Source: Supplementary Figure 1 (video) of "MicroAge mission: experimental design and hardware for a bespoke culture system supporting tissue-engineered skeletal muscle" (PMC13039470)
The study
The authors design a culture system for human skeletal muscle constructs on the International Space Station. Immortalised human myoblasts in a fibrin/ECM hydrogel form constructs around fixed anchorage points in 3D-printed PLA scaffolds, three per scaffold, and are differentiated into myotubes. Platinum electrodes in the flight culture chamber stimulate them.

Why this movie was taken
It accompanies the validation of the stimulation and impedance-sensing system, made because the flight hardware has no room for a camera or force sensor. It shows constructs during the stimulation protocol: 180 cycles of 5 s over 15 min, each with 500 ms of stimulation (25 bipolar ±10 V pulses at 50 Hz) then 4.5 s without. The cells are probably the control line AB1167_CTL, as in the related validation figure; the video legend text was not available. No fluorescent marker is mentioned, so the pink-red colour should not be read as a reporter. There are no labels, clock or scale bar; playback speed, the part of the protocol filmed and the exact set-up are not stated.

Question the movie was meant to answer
Do the constructs move or change shape during the stimulation protocol, and if so, where and with what timing?

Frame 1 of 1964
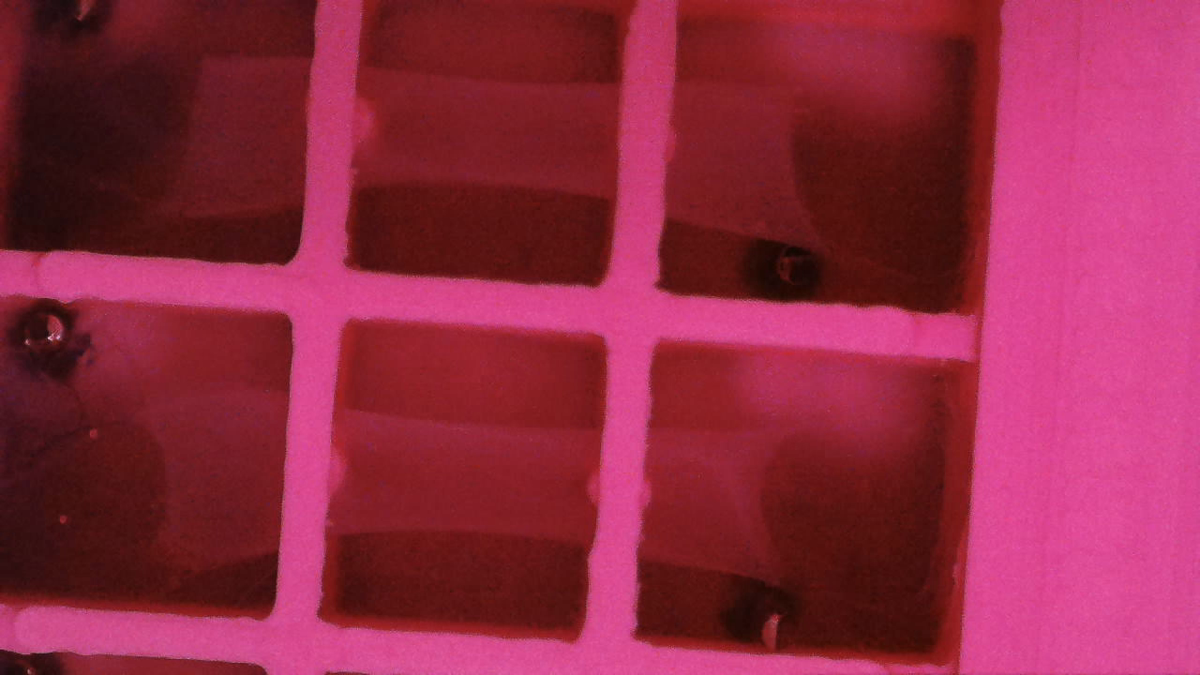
Each construct is a strip of human muscle: myoblasts in a fibrin/ECM gel pull on the matrix, compact it between anchorage points, and fuse into myotubes that in other engineered muscles align along the line of tension. Two constructs appear to lie in view as paler translucent bands crossing beneath the PLA crossbars, with a third scaffold row just entering. Beyond the crossbars the bands flare into end flaps that stop short of the chamber wall, with concave edges and only faint strands running on from their corners. The anchors are therefore probably the crossbars, where small pale knobs sit against the tissue, and the narrowed middle segment fits a gel already compacted between them, so the tissue probably carries resting tension. Myotubes cannot be resolved, so this frame cannot show how mature or aligned they are.

The experiment asks whether this tissue couples excitation to contraction. A field pulse should depolarise the myotube membrane, release calcium from the sarcoplasmic reticulum and drive actin–myosin cycling. At 50 Hz, twitches in skeletal muscle usually sum toward a tetanus, so each 500 ms train should give one brief pull, then relaxation. Between anchors, force would mostly be held isometrically; the lightly held flaps should move most. The dark round fittings in the end compartments may be electrodes. A single frame cannot tell whether the muscle is resting or contracting.

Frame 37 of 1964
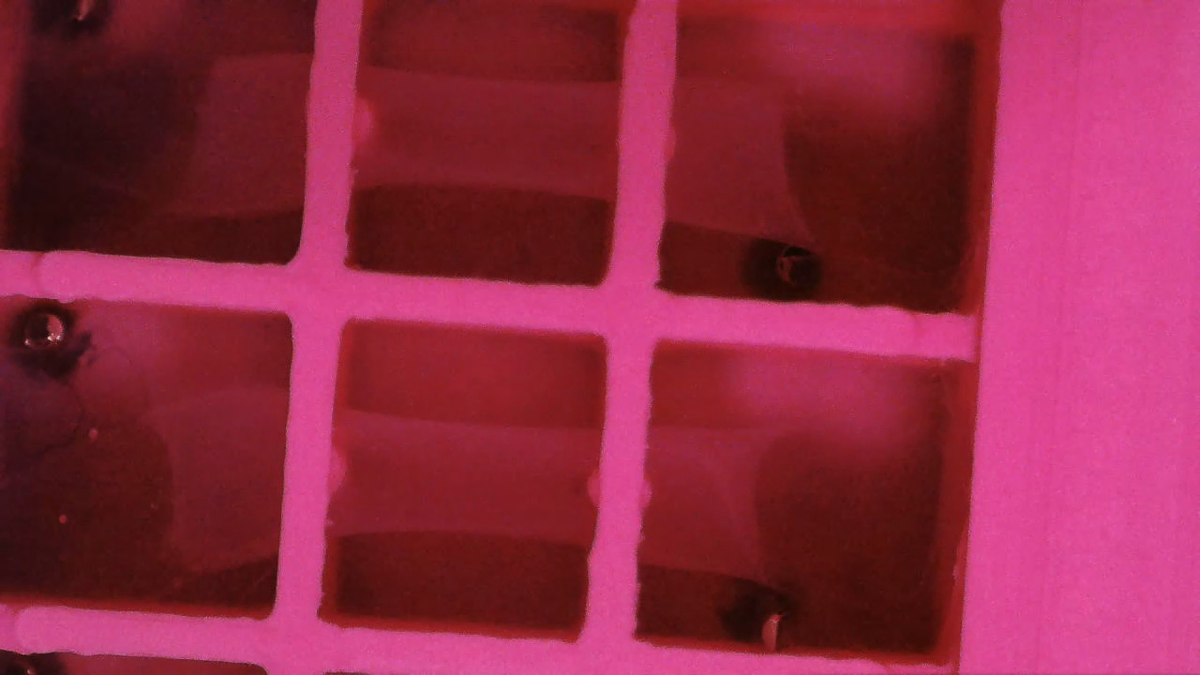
The constructs shorten along their long axis, the first sign in this movie that the muscle contracts. All four free ends lie still until about frame 21, are already about two-fifths of the way in at frame 25 and nearly fully drawn in by frame 37, when each construct has lost about 2.5% of its end-to-end length. Opposite ends move toward each other while scaffold and fittings stay put, so drift is excluded and bulk flow is an unlikely cause. Both constructs start together, as expected if one field pulse train depolarises their myotubes; calcium release and cross-bridge cycling would then do the pulling, though neither stimulus nor calcium is shown.

The middle segments do not stay rigid either. As the ends come in, the upper one widens by about 3% and the lower by about 1%, the bulge expected of tissue that keeps its volume while shortening or drawing material in. This is small beside the movement of the flaps, so the middle is probably close to isometric between its anchors and the flaps shorten more freely. Relaxation has not yet appeared, so whether this is one 500 ms tetanus in a repeating cycle remains open.

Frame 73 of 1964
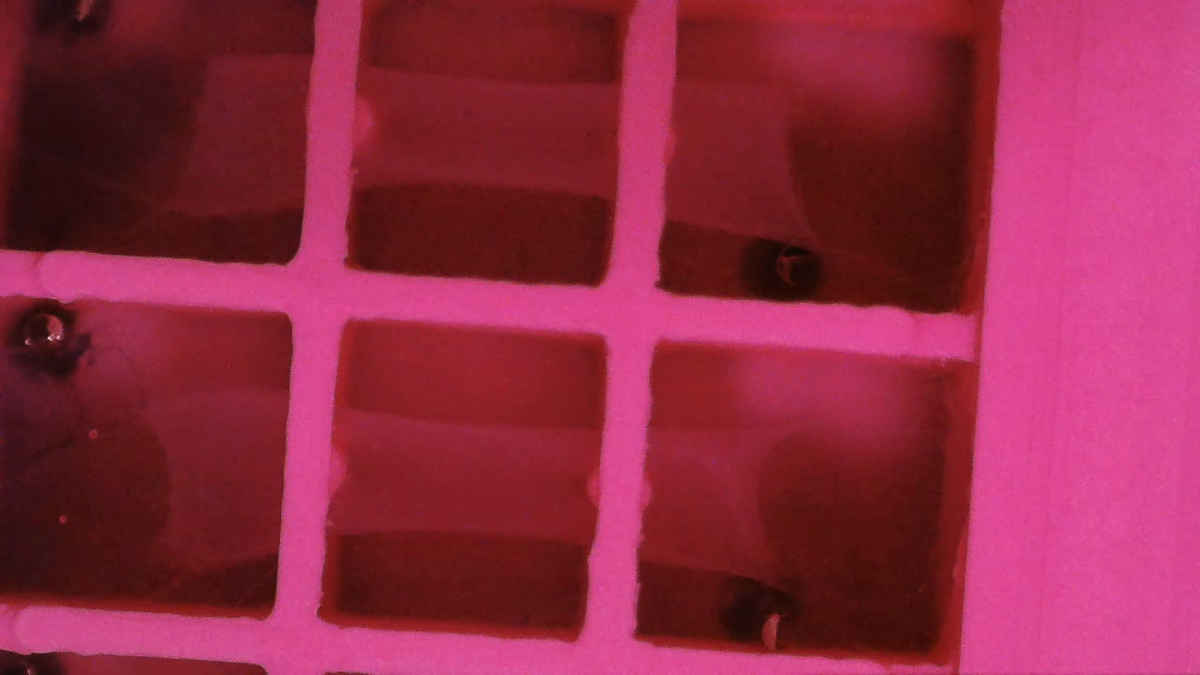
The muscle finishes its pull and starts to relax. The free ends reach their innermost position around frame 45, about 24 frames after the pull began, and by frame 73 they have recovered about half of the shortening. All four ends take part, moving back toward the chamber ends in both constructs at once.

The middle segments, which bulged during the pull, are nearly back to their resting width by frame 73, ahead of the flaps. SERCA pumps returning calcium to the sarcoplasmic reticulum and cross-bridges detaching would let the stretched matrix recoil. The lag of the flaps behind the anchored middle would fit tissue that has little load to pull it straight and must recoil through its own viscosity, but that is a guess; the flaps also have much farther to travel.

If the rise matches a 500 ms train, about 24 frames to peak means playback near real time, because a fused tetanus should climb for about as long as the pulses last. The playback speed is not stated, and the pull has not yet repeated.

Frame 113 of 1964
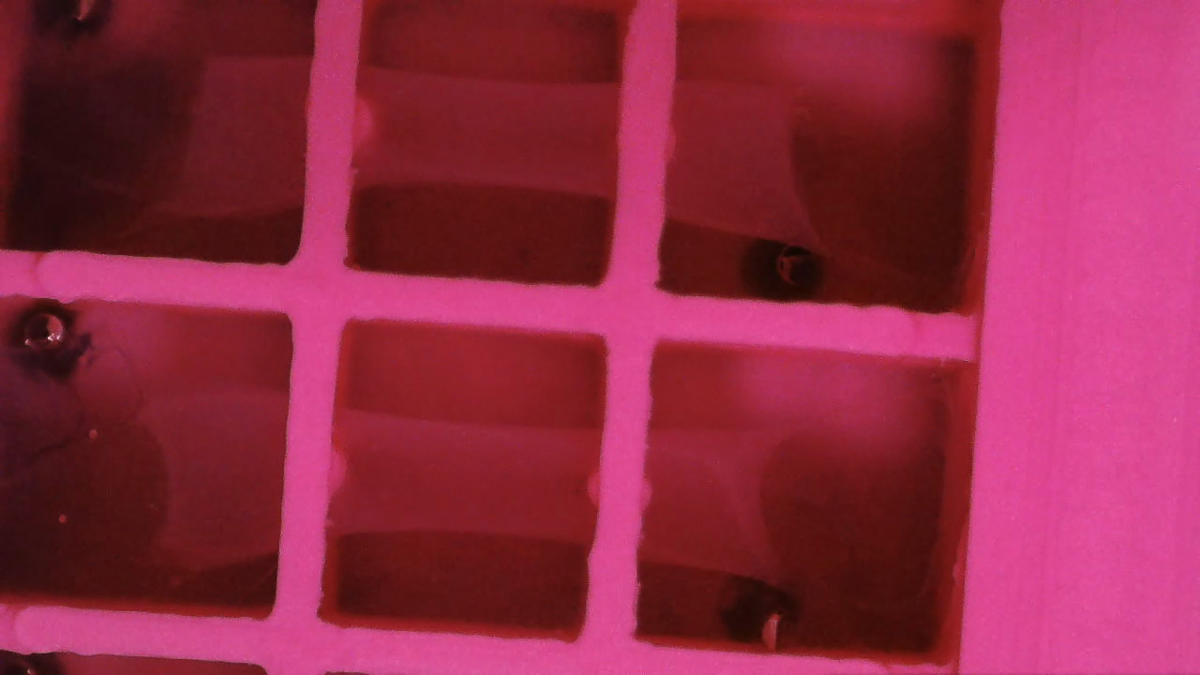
The constructs go on lengthening as the muscle relaxes. The shortening left falls from about half at frame 73 to about a fifth at frame 100 and 12–19% at frame 113. All four free ends move outward together while the scaffold and fittings stay still.

The return slows as it proceeds, roughly as an exponential with a time constant of about 25 frames. A viscoelastic gel would give such a course: once calcium falls and cross-bridges detach, stretched matrix probably recoils against its own viscosity. Slow calcium clearance by immature myotubes could add to this, and the movie cannot separate the two. Human myobundles grown from primary cells have twitch kinetics about twofold slower than adult human muscle [PMC4337710].

No second pull has appeared by frame 113. If playback were real time at 25–30 frames per second, the 5 s cycle, counted from the start of the first pull near frame 21, would put the next one at roughly frames 146–171, a testable prediction.

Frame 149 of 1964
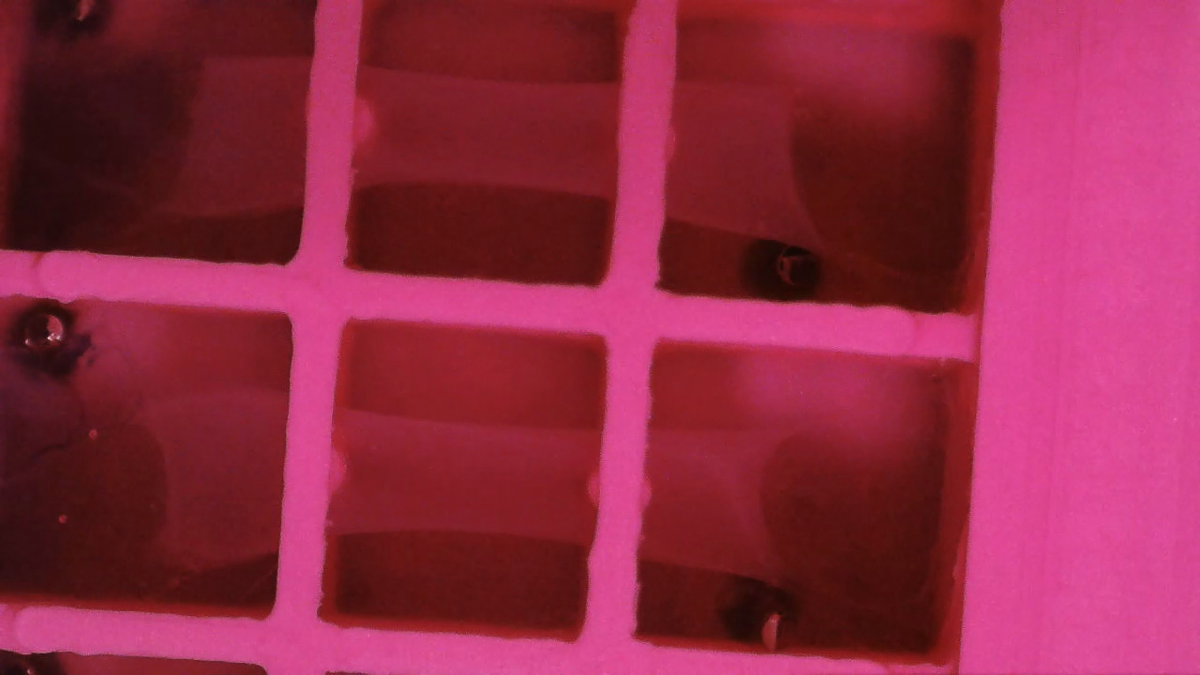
The muscle is almost quiet over this interval. The last of the relaxation plays out as a slow creep: the shortening left falls from 12–19% at frame 113 to about 6–11% at 149, and the middle segments keep their resting width. The constructs have not quite regained the length they had before the pull; each is about 0.2–0.3% shorter end to end. Cytosolic calcium is presumably low and few cross-bridges are cycling, so slow recoil of the stretched matrix against the cells' baseline tension probably sets the pace.

The stillness also says something about control. Cultured myotubes often twitch spontaneously, but neither construct twitches here with even a tenth of the first pull's size, so that pull looks more like a response to a stimulus than part of ongoing spontaneous activity. Twitches of single myotubes could still be missed.

No second pull has begun, nearly 130 frames after the first. For a 5 s cycle this means real-time playback at more than about 25 frames per second.

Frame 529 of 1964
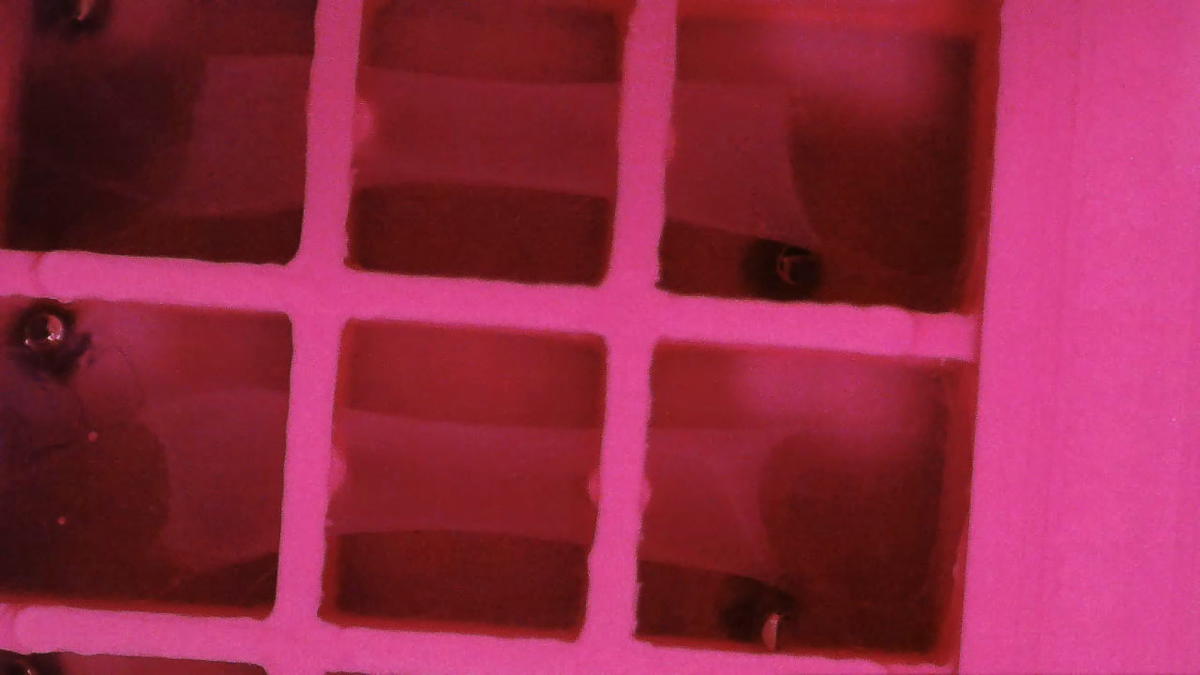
The muscle contracts three more times, beginning near frames 170, 319 and 469, so the coupling from excitation to contraction survives repeated use. With the first pull near frame 21, the spacing is a steady 149 frames, which is 5 s at 29.8 frames per second. Such regular pulls, shared by all four ends of both constructs, fit pacing by the stimulus and make spontaneous twitching unlikely.

Each pull takes about 20 frames to peak and draws the ends in to the same inner position as the first. The upper middle segment bulges by about 3% each time. After the last pull, shortening is complete at frame 492, roughly half recovered at 511, and 18–24% of it remains at 529. Relaxation is getting somewhat quicker: the pull's width at half height falls from about 46 frames to 38 in the upper construct. Faster calcium clearance or a gel loosened by repeated strain could do this.

Resting length is not fully regained. Before the third of these pulls the constructs are 0.3–0.4% shorter than at the start, so the stroke shrinks a little while the fully contracted length stays the same. Slow, incomplete recoil of the gel or a rise in the cells' baseline tension could explain it.

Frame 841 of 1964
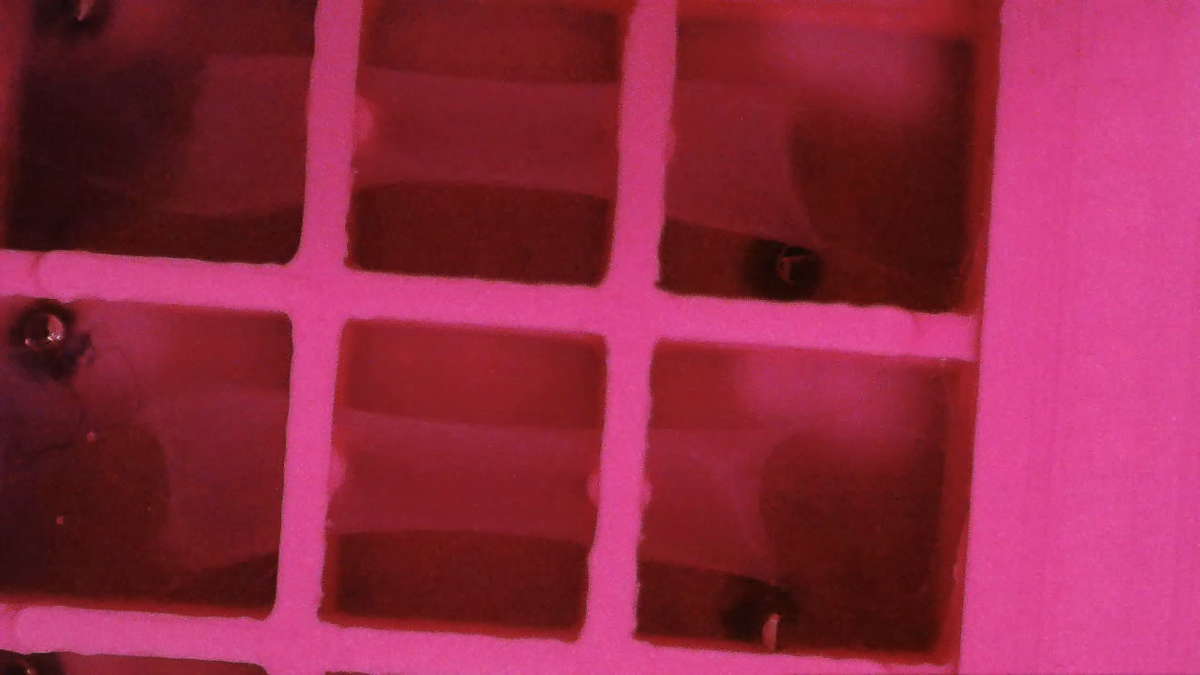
The muscle contracts twice more on the same beat, beginning near frames 618 and 768, so each 149-frame cycle so far has produced one pull. All four free ends come in together. At frame 785 both constructs are at full shortening, 43–61% of it remains at 805, and 4–18% is left at 841. This fits the 5 s protocol at just under 30 frames per second and supports pacing by field pulses rather than spontaneous activity. No extra twitch appears between pulls.

The fully contracted length matches that of the first pulls to within about 0.3%, so contraction reaches as far inward as before. The resting length, however, keeps creeping shorter and is now about 0.5–0.6% below its starting value, which makes the stroke smaller than in the first pull. The change per cycle is less than after the first pull, the pattern expected of a viscoelastic gel settling under repeated load, although rising baseline tension in the cells would look alike. Peak force remains unknown, because the anchored middle segments hold it almost isometrically.

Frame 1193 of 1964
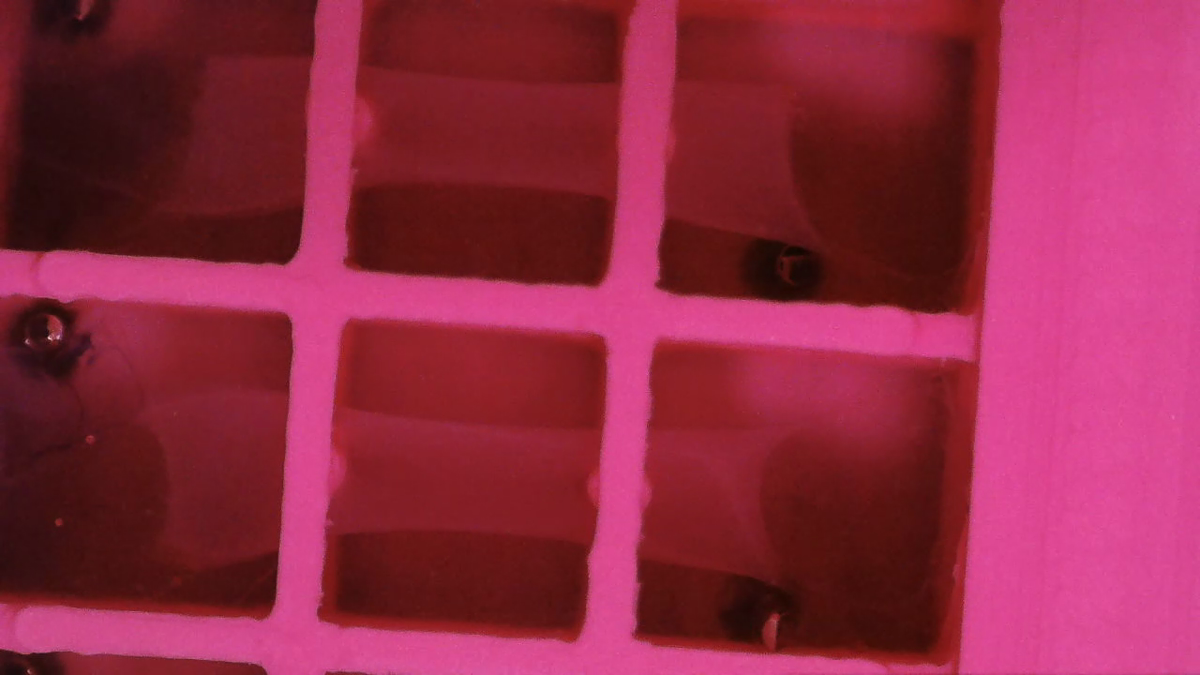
The muscle contracts twice more, beginning near frames 917 and 1066, each pull on the 149-frame beat and shared by all four ends of both constructs. The ends peak about 20 frames after onset and have recovered half of the shortening after about another 25, a quicker relaxation than after the first pull. Frame 1193 falls late in the rest period, with recoil essentially complete.

Each pull carries the ends to the same inner position as before, and the upper middle segment still bulges, by a little under 3%. The resting length before each pull has slipped further, to about 0.6–0.7% below the starting value by frame 1193, and the slip is now much slower per cycle than at first. The opposite ends both creep inward while the scaffold stays put, so this is the tissue and not camera drift.

Nothing tears or slides visibly at the crossbars. The gel probably settles under repeated strain, or the cells hold slightly more baseline tension; an unchanged contracted length argues against a marked loss of contraction, but force is not measured.

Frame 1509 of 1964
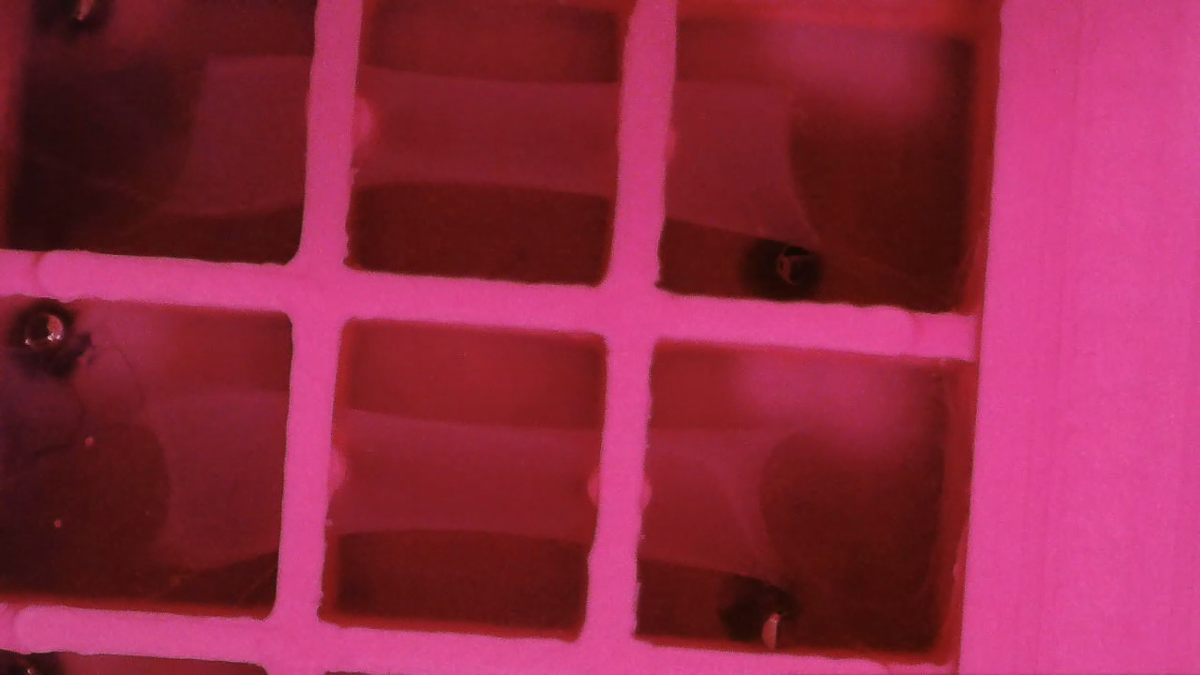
The muscle contracts twice more, beginning near frames 1214 and 1364. At frame 1379 both constructs have reached more than nine-tenths of their shortening, and at 1398 about two-thirds of it remains, so the tetanus and its relaxation are plain at all four ends. The pulls keep the 149-frame spacing and no cycle is skipped.

Frames 1193 and 1509 both fall late in the rest period, so they fairly compare resting length. By 1509 the constructs lie slightly shorter, now about 0.7–0.9% below their length at the start. The fully contracted length has not changed, so the stroke has shrunk to roughly 2.1% of end-to-end length in the upper construct and 1.7–1.8% in the lower. A gel that recoils incompletely between pulls would explain this, as would a slow rise in the cells' baseline tension; calcium that stays slightly raised at rest is one possible reason for the second.

Fatigue that merely weakened each pull should leave the ends short of their earlier inner position, and that is not seen. It could still be hidden if the shorter resting length made that position easier to reach.

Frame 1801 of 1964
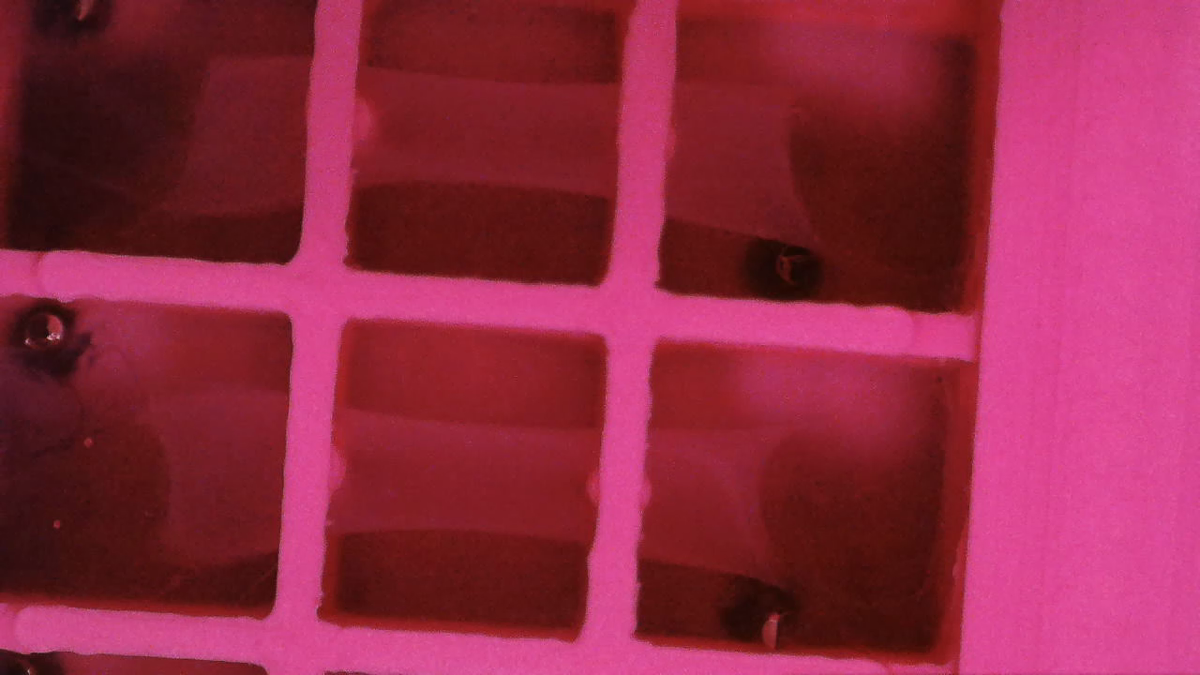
The muscle contracts twice more, beginning near frames 1513 and 1662, on the same 149-frame beat and at all four free ends. Frame 1690 still shows about nine-tenths of the second pull's shortening, and by 1801, late in the rest period, recoil is almost complete. Excitation therefore still leads to contraction in every cycle so far, and no extra twitch appears between them.

The ends reach the same inner position as in the earliest pulls. Resting length slips only a little more, to about 0.8–1.0% below the start, with no sudden step that would suggest an anchor letting go. The upper middle segment bulges by about 2.5%, somewhat less than the 3.3% of the first pull, while its resting width is unchanged, so its active shape change may have weakened slightly.

If playback is just under 30 frames per second, the movie so far spans about a minute, or 12 of 180 cycles. In another fibrin-based construct made from immortalised human cells, longer trains every 5 s for one minute already lowered force somewhat [PMC12109395], so mild fatigue here is plausible, but the movie shows movement and not force.

